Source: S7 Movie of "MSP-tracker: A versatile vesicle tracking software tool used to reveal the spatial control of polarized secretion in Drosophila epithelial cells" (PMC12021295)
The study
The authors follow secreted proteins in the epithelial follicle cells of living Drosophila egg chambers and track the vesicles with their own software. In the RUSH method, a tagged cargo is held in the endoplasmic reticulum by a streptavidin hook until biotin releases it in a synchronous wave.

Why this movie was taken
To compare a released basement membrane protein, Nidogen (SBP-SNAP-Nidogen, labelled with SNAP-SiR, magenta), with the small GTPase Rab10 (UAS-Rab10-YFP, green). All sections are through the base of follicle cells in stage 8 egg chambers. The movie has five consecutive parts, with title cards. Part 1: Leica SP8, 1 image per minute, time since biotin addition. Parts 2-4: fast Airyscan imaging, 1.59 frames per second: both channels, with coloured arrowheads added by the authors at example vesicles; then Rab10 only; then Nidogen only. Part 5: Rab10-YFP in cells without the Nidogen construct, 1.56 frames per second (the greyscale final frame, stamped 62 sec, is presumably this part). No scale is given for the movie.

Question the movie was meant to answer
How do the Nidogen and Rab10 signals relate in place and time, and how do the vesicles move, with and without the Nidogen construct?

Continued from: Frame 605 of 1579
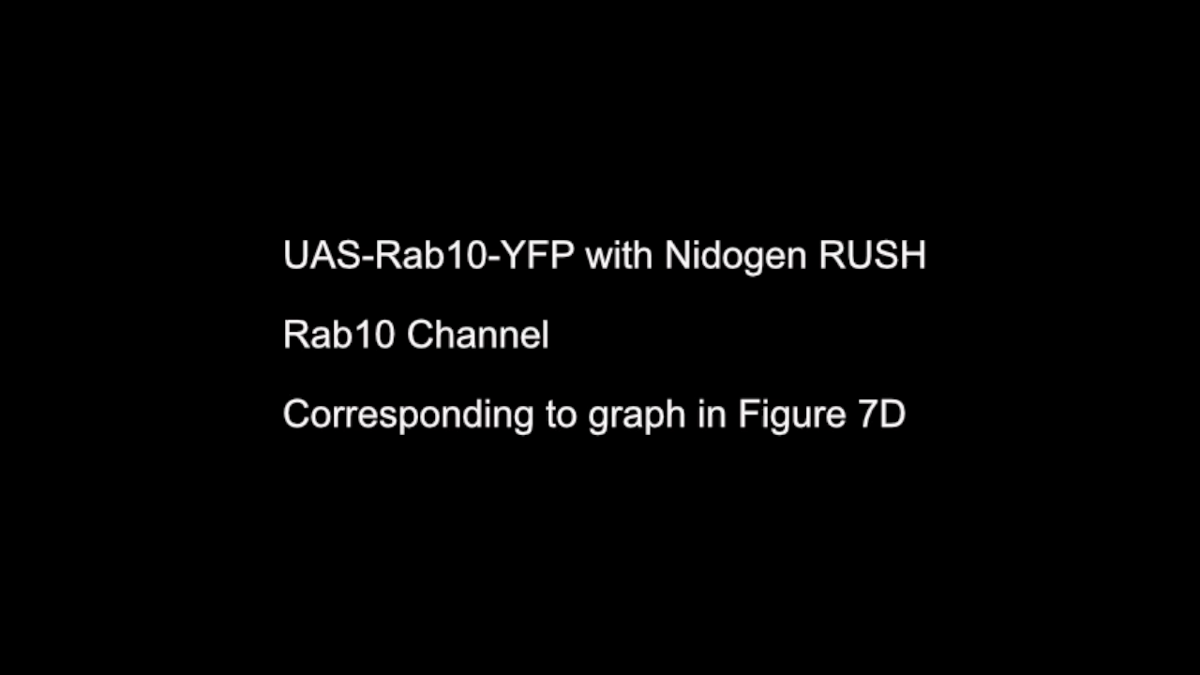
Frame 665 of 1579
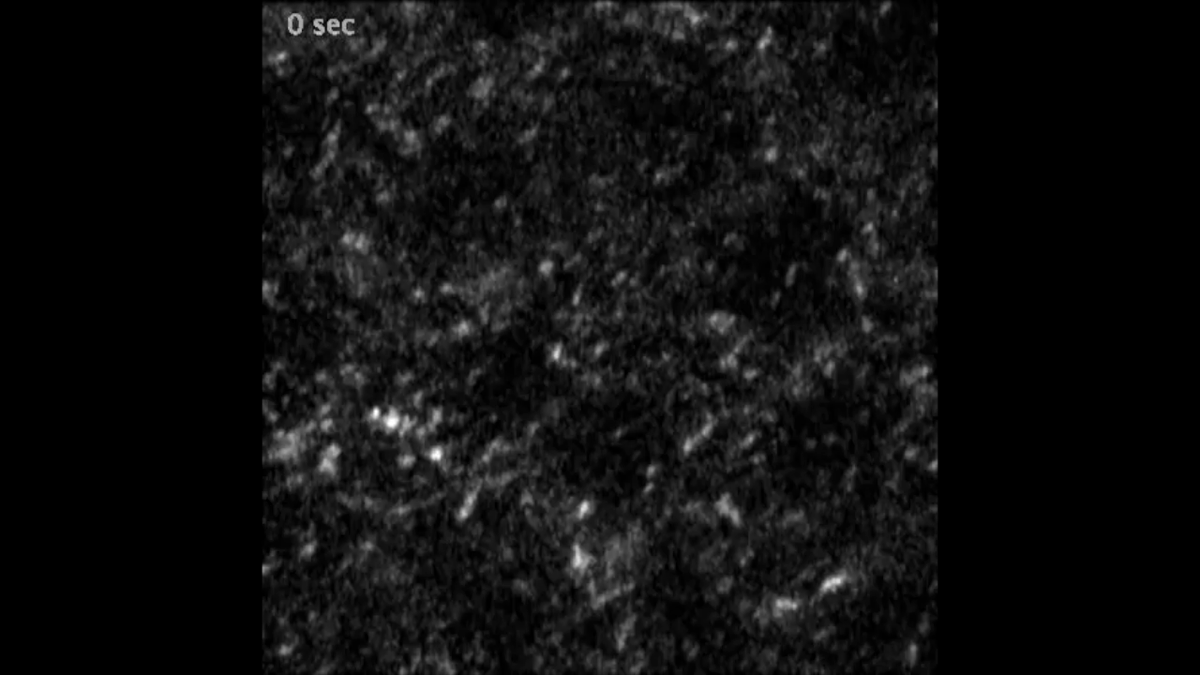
Rab10 in these follicle cells sits on two forms of basal membrane: compact puncta, the brightest gathered in a small group, and elongated streaks that mostly share one slant. The streaks stand out with Nidogen hidden, so their shape belongs to the Rab10 membranes. A few tilt the other way, which argues against scan distortion alone and fits tubules or moving vesicles on largely aligned tracks. One faint, gently curved line, much longer than the rest, could be a thin tubule or several carriers in file along one microtubule.

The bright group probably marks the exit side of a Golgi station, where Rab10 would collect before carriers leave, but a Golgi marker is needed to confirm that. The weak haze may be inactive cytosolic Rab10 or out-of-focus vesicles.

The clock has restarted at 0 s, so this shows no movement yet. Some streaks may be standing compartments rather than runs, like the tubules described just above the base of these cells in fixed tissue (PMC10939200).

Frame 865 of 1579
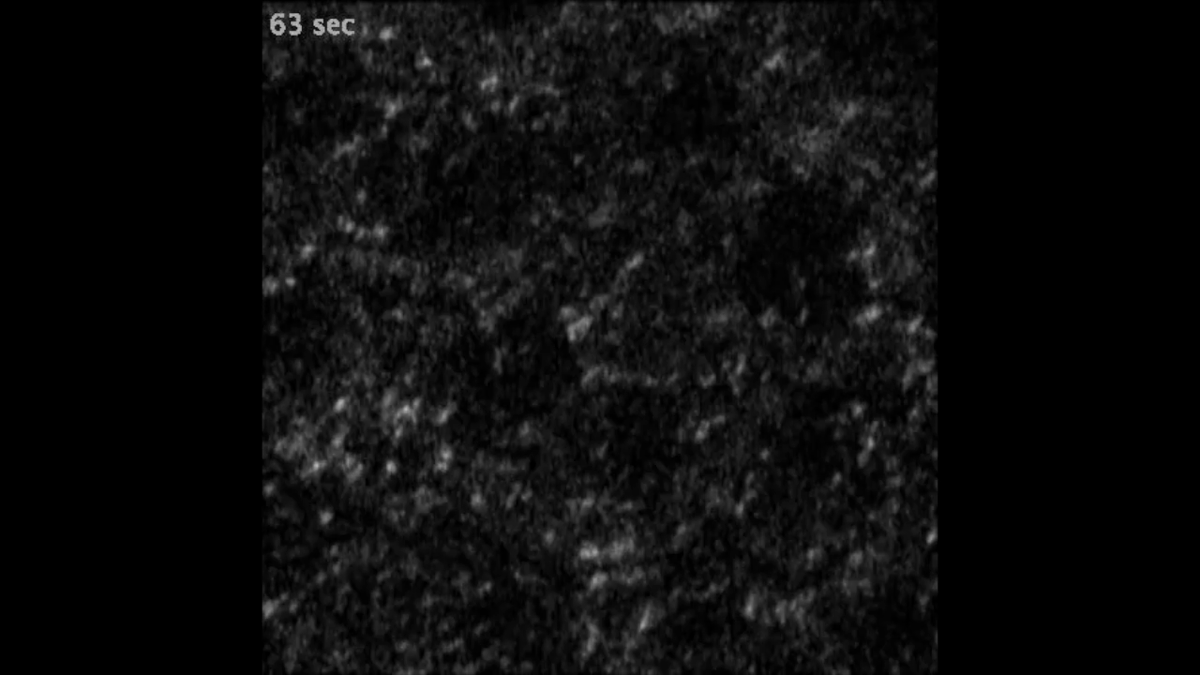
Rab10 in these follicle cells splits into anchored hubs, moving carriers and a few lasting routes. From about 31 s these are the same images as the two-channel series, so the Rab10-only vesicles marked there, running at roughly 0.6-1 µm/s, belong to this field. The bright group stays in roughly the same place for 63 s but changes inside: its brightest puncta fade within about 20 s, a neighbouring punctum is bright from about 24 to 42 s, and by 52 s mostly small, dim puncta remain. A fixed Golgi exit site shedding Rab10 membrane would do this, although no budding is resolved. Part of the fade is bleaching of YFP: Rab10 loses almost a fifth of its overall signal while Nidogen recorded at the same time keeps its brightness, so focal drift is an unlikely cause.

Many streaks appear and vanish between views 10 s apart, yet about half of the Rab10 pattern survives 15 s. One streak keeps its place and slant to 42 s, and a curved path elsewhere is marked repeatedly until 52 s. These are either paused tubules or carriers reusing one microtubule, which supports tracks over random jitter.

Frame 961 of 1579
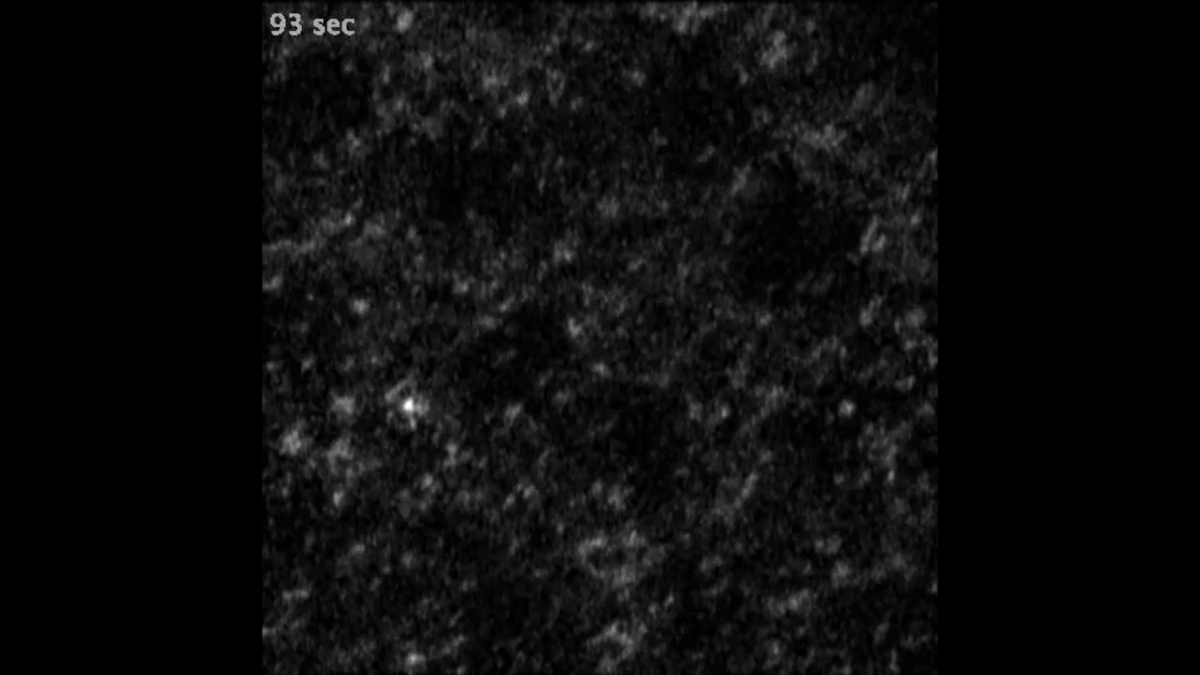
Rab10 is gathering afresh at one of the anchored hubs while the carriers around it keep turning over. From 63 to about 85 s this hub is a loose patch of small, weak Rab10 membranes, apart from brief flickers. A compact punctum stands out at its centre from about 86 s, jumps in brightness within a second near 88 s, and then stays in place, almost as bright, to 93 s. Bleaching cannot produce that rise, and general refocusing is unlikely because most neighbours stay dim. A jump this sudden fits small membranes merging or a carrier arriving, perhaps moving vertically into the section, at least as well as gradual recruitment of Rab10 onto a new exit domain; Nidogen is not shown to help decide.

A second hub also holds its place but rearranges, from short parallel bars near 73 s to an irregular ring by 93 s. Hubs are therefore not simply running down, as the earlier fading might have suggested. Streaks are now fainter, which reflects continued bleaching.

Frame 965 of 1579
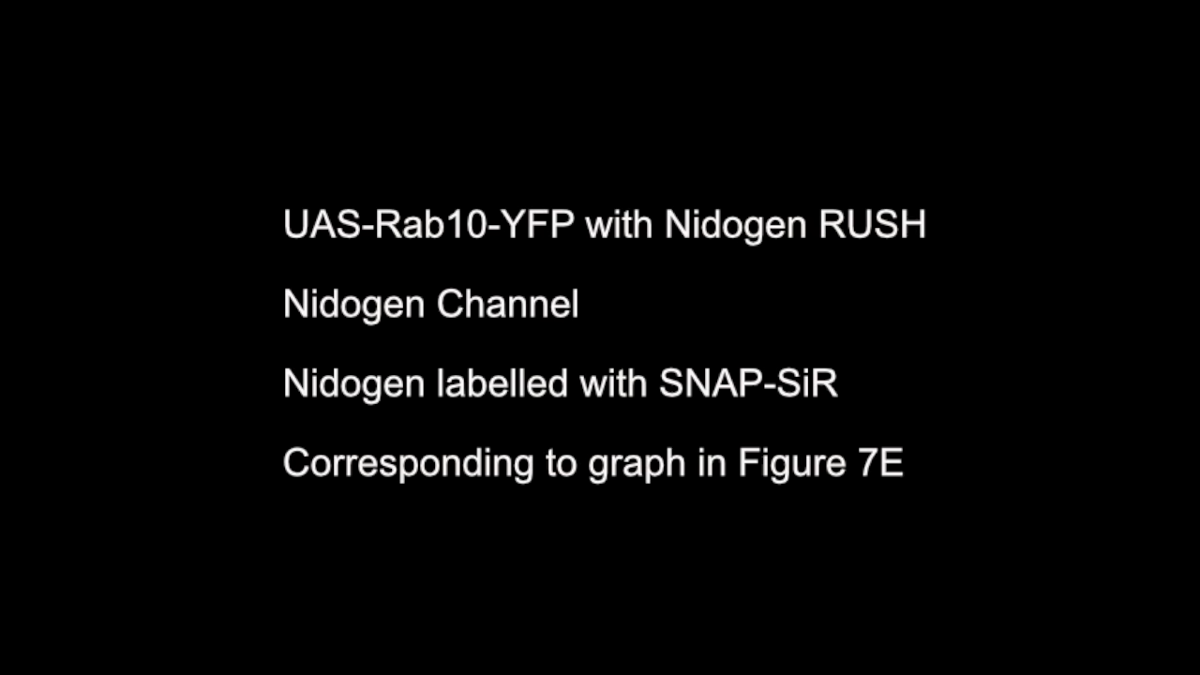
The follicle cells show nothing new: the Rab10 series has ended with one hub still bright, and a card introduces Nidogen alone from cells carrying both constructs.

Nidogen gives a different kind of evidence from Rab10. SNAP-SiR is bound covalently to the cargo, which lies inside the vesicle, so the label cannot switch off or return to the cytosol as Rab10 can. If a Nidogen spot disappears, the cargo has moved, been secreted or left the section, or the dye has bleached. Moving Nidogen spots would therefore show transport of the cargo itself rather than Rab10 coming and going on membranes.

The large stations should dominate this view and stay put, with carriers as small, dim spots between them. If those spots run along the same slant as the Rab10 streaks, shared tracks become more likely; if they only jitter, the mobile Rab10 membranes may mostly carry little tagged Nidogen.

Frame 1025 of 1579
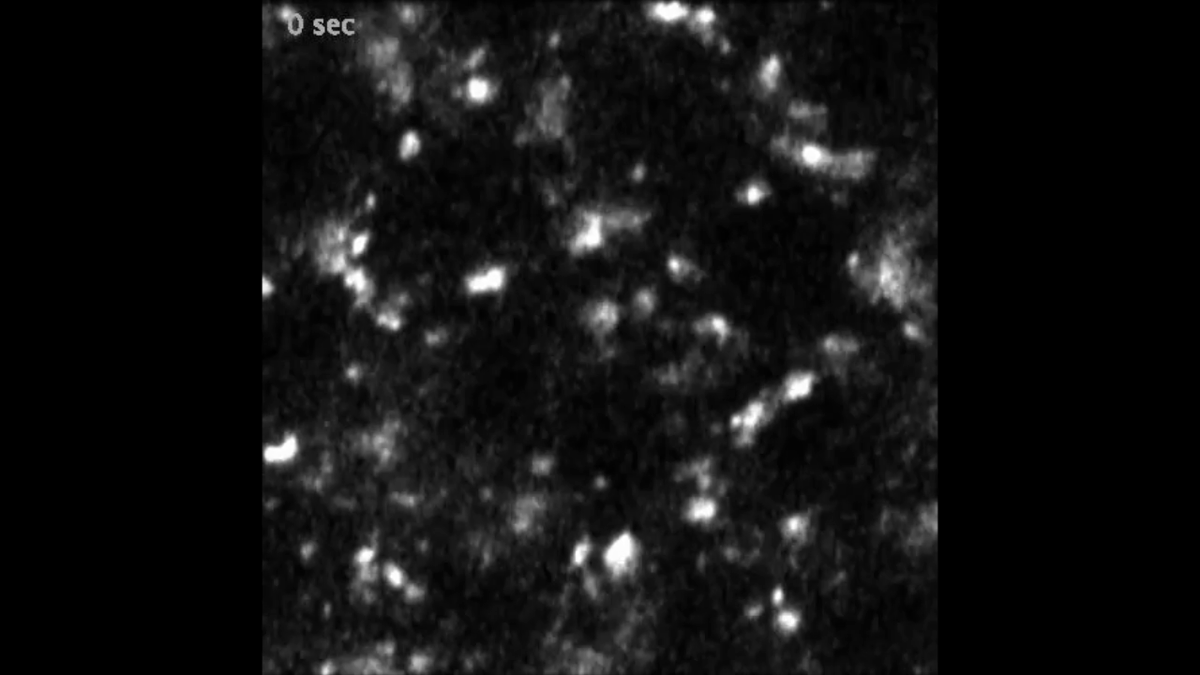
The follicle cells concentrate this Nidogen in discrete stations with little left between them, so most labelled cargo in the section has probably already left the ER. The stations, mostly 0.5-1.2 µm across, take two forms: compact, very bright puncta or short bars, and broader, weaker patches. Several combine both, such as a bright punctum within a dimmer elongated band. Cargo may be condensing in one part of a Golgi unit or another anchored compartment before it leaves, although stations lying at different depths or seen from different angles would look similar.

Many of the bars lie along the same general slant as the Rab10 streaks, so the cells' shared axis also orders the stations and not only the carriers. Small, dim spots between the stations are the likeliest carriers. They are mostly round, which fits the idea that many elongated Rab10 membranes hold little tagged Nidogen; weak signal could also hide thin, loaded tubules.

The clock is at 0 s, so no transport can be read yet.

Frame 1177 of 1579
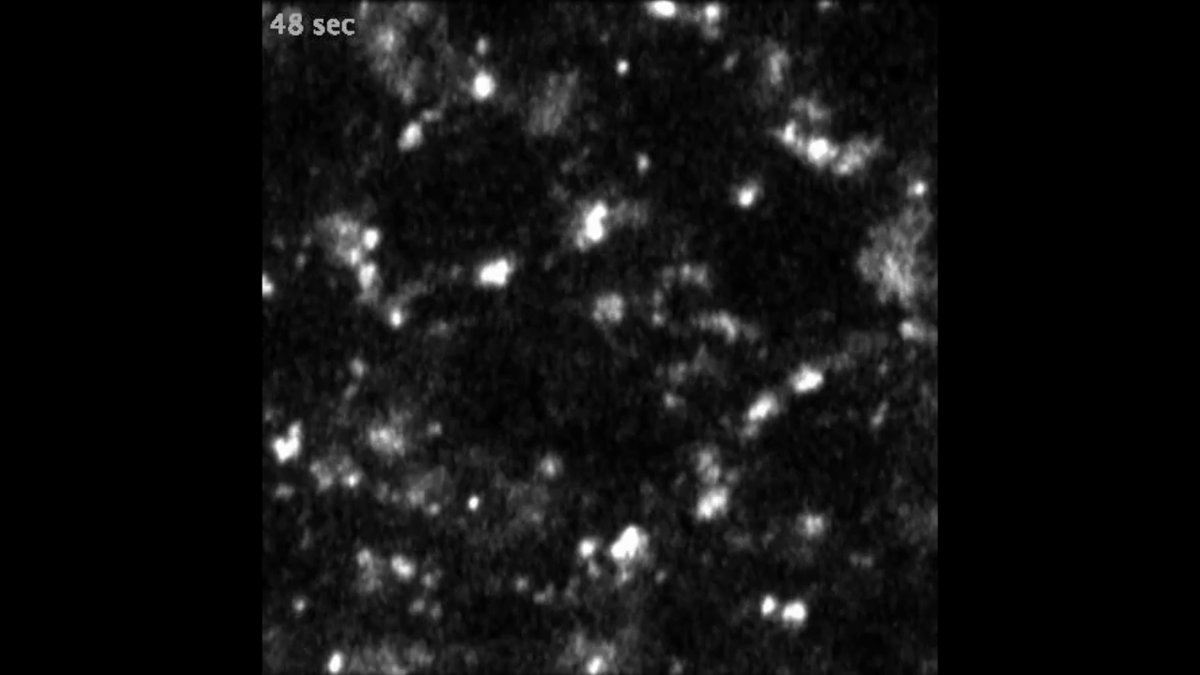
Nidogen stays mainly in anchored stations, while small amounts of it appear to leave or pass between them. Over 48 s nearly all large stations keep their arrangement, apart from a slight shared drift of under half a micron, and the total Nidogen signal hardly changes, so emptying is slow on this timescale, as the slow series implied. One bar-shaped station carries a small spot at one end, which stands clear of it at 16 s and is gone by 25 s. This could be a carrier budding off, although a passing vesicle or movement out of focus would look the same.

Between stations, many dim spots do not persist across views 8 s apart. A string of faint spots links two stations at 32 s only, and short slanted streaks appear briefly near 40-48 s. Some mobile cargo therefore takes elongated or aligned forms like those of Rab10, which fits shared tracks. From about 31 s these are the images of the two-channel series, so some of these spots are its marked double-positive carriers, and cargo itself is moving, not only Rab10. In contrast, one compact spot appears by 25 s and barely moves afterward, perhaps a paused or docked carrier. No spot can be seen being secreted.

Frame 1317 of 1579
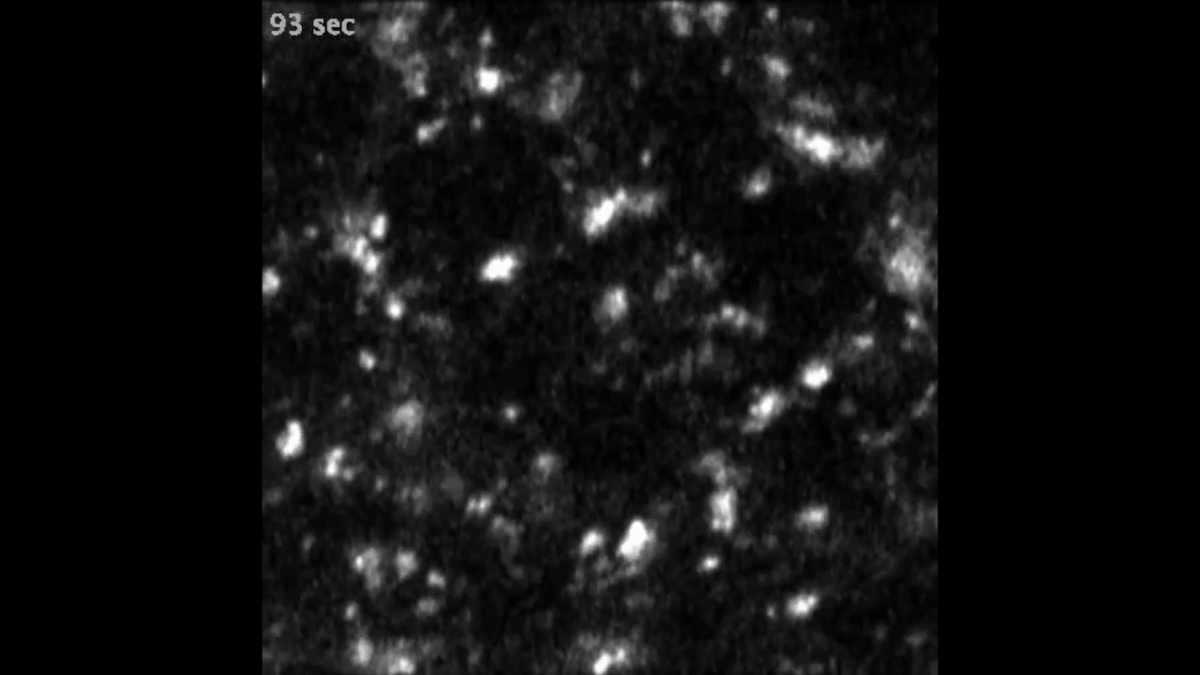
Nidogen carriers can deliver cargo to stationary Nidogen compartments as well as leave them. Between about 55 and 58 s a small carrier, marked earlier as also bearing Rab10, runs up to a small anchored Nidogen spot and joins it. The Nidogen there roughly doubles and stays raised to 64 s, when the spot looks divided in two. Fusion, docking or close overlap would all look like this, but traffic toward a compartment is clear.

Most stations hold their places from 48 to 93 s while reshaping. One of a close pair keeps its main body while its small companion splits or is joined by another spot at 56 s, weakens, reappears at 70 s, and is only a faint satellite at the end. Another station extends a tail along the shared slant at 56 and 70 s, then dims by 85-93 s. Nidogen as a whole barely fades, so bleaching does not explain that; carriers drawn off, carriers arriving or a tilt out of focus could.

Other small spots last only 8-15 s, and one appears below a lengthening station at 85 s and persists at 93 s. These are probably paused carriers. Nidogen therefore both runs and pauses, but no spot is seen being secreted.

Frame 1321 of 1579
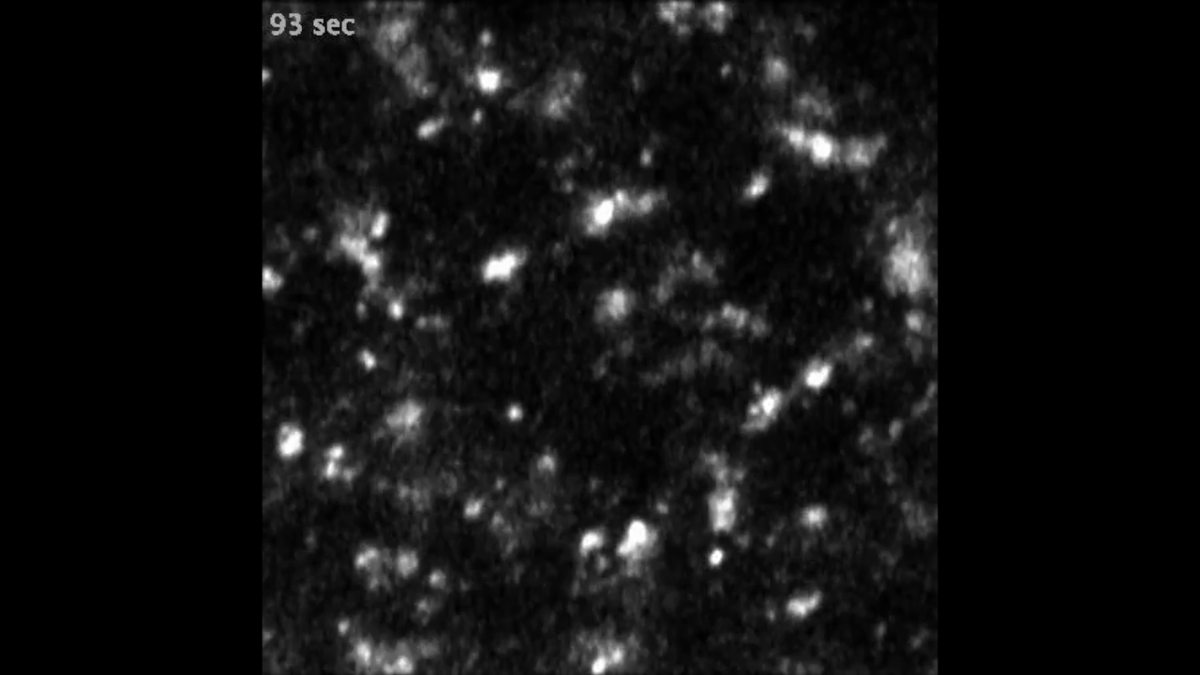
Nidogen stations do not change beyond flicker here: the clock still reads 93 s, so a second or so has passed, and every large station keeps its place with only slight differences in texture. That is expected if they are anchored compartments that change over minutes.

The small spots are less steady, as light carriers would be. The one below the lengthened station shifts by roughly its own width toward that station and looks sharper and brighter, so its slight dimming noted earlier was probably focus or scan noise rather than cargo loss. A step this small could be jitter of a paused or tethered carrier, or the start of a run. Elsewhere a close pair of spots now appears as one, which could be merging, one partner leaving focus, or a single carrier caught twice as it moved during the scan. Neither change shows secretion or directed transport.

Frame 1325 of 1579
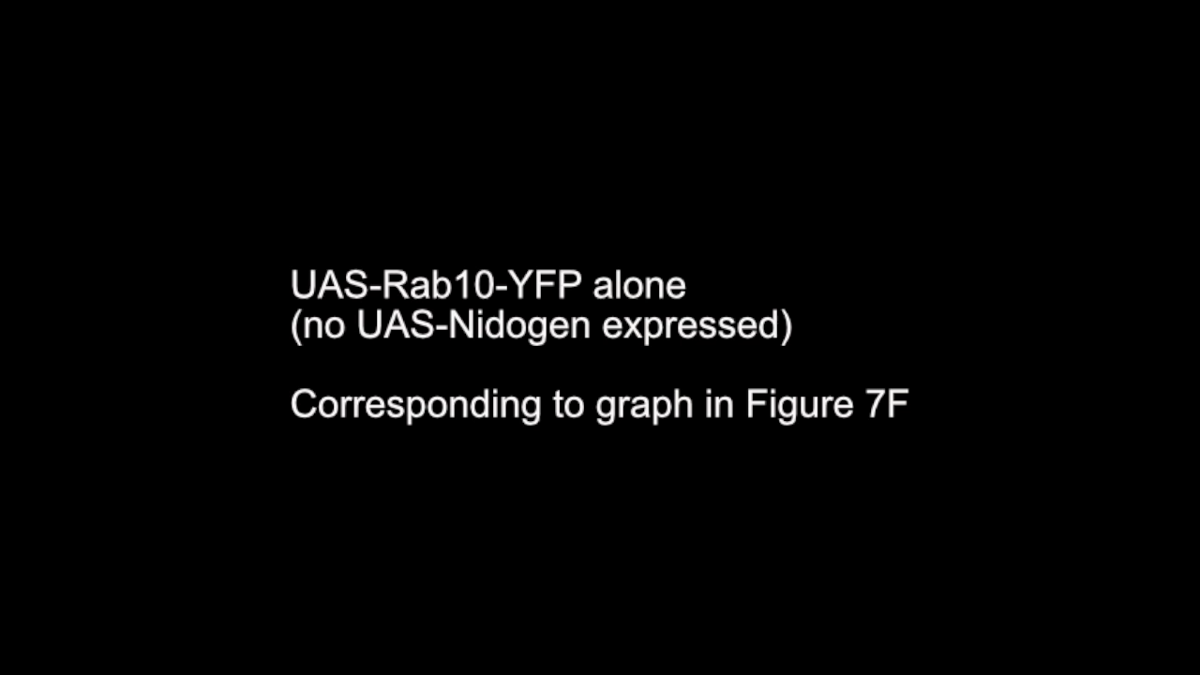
The follicle cells show nothing new: the Nidogen series has ended with its stations still bright and anchored, and a card introduces Rab10 in cells that do not express UAS-Nidogen.

These cells should not be empty of cargo. At stage 8 the follicle cells normally make their own Nidogen along with Collagen IV, Laminin and Perlecan, so this part removes only the extra, tagged Nidogen and its synchronised wave. If Rab10 still forms anchored hubs, slanted streaks and short-lived carriers, the cells' ordinary traffic is enough to sustain them. If streaks become rarer, slower or differently shaped, a surge of Nidogen may be loading or reshaping the carriers.

The comparison has limits. Without a second UAS transgene competing for Gal4, Rab10-YFP could be more strongly expressed, which might itself enlarge its compartments. Different cells, depth and orientation could also alter how many streaks appear and which way they slant.

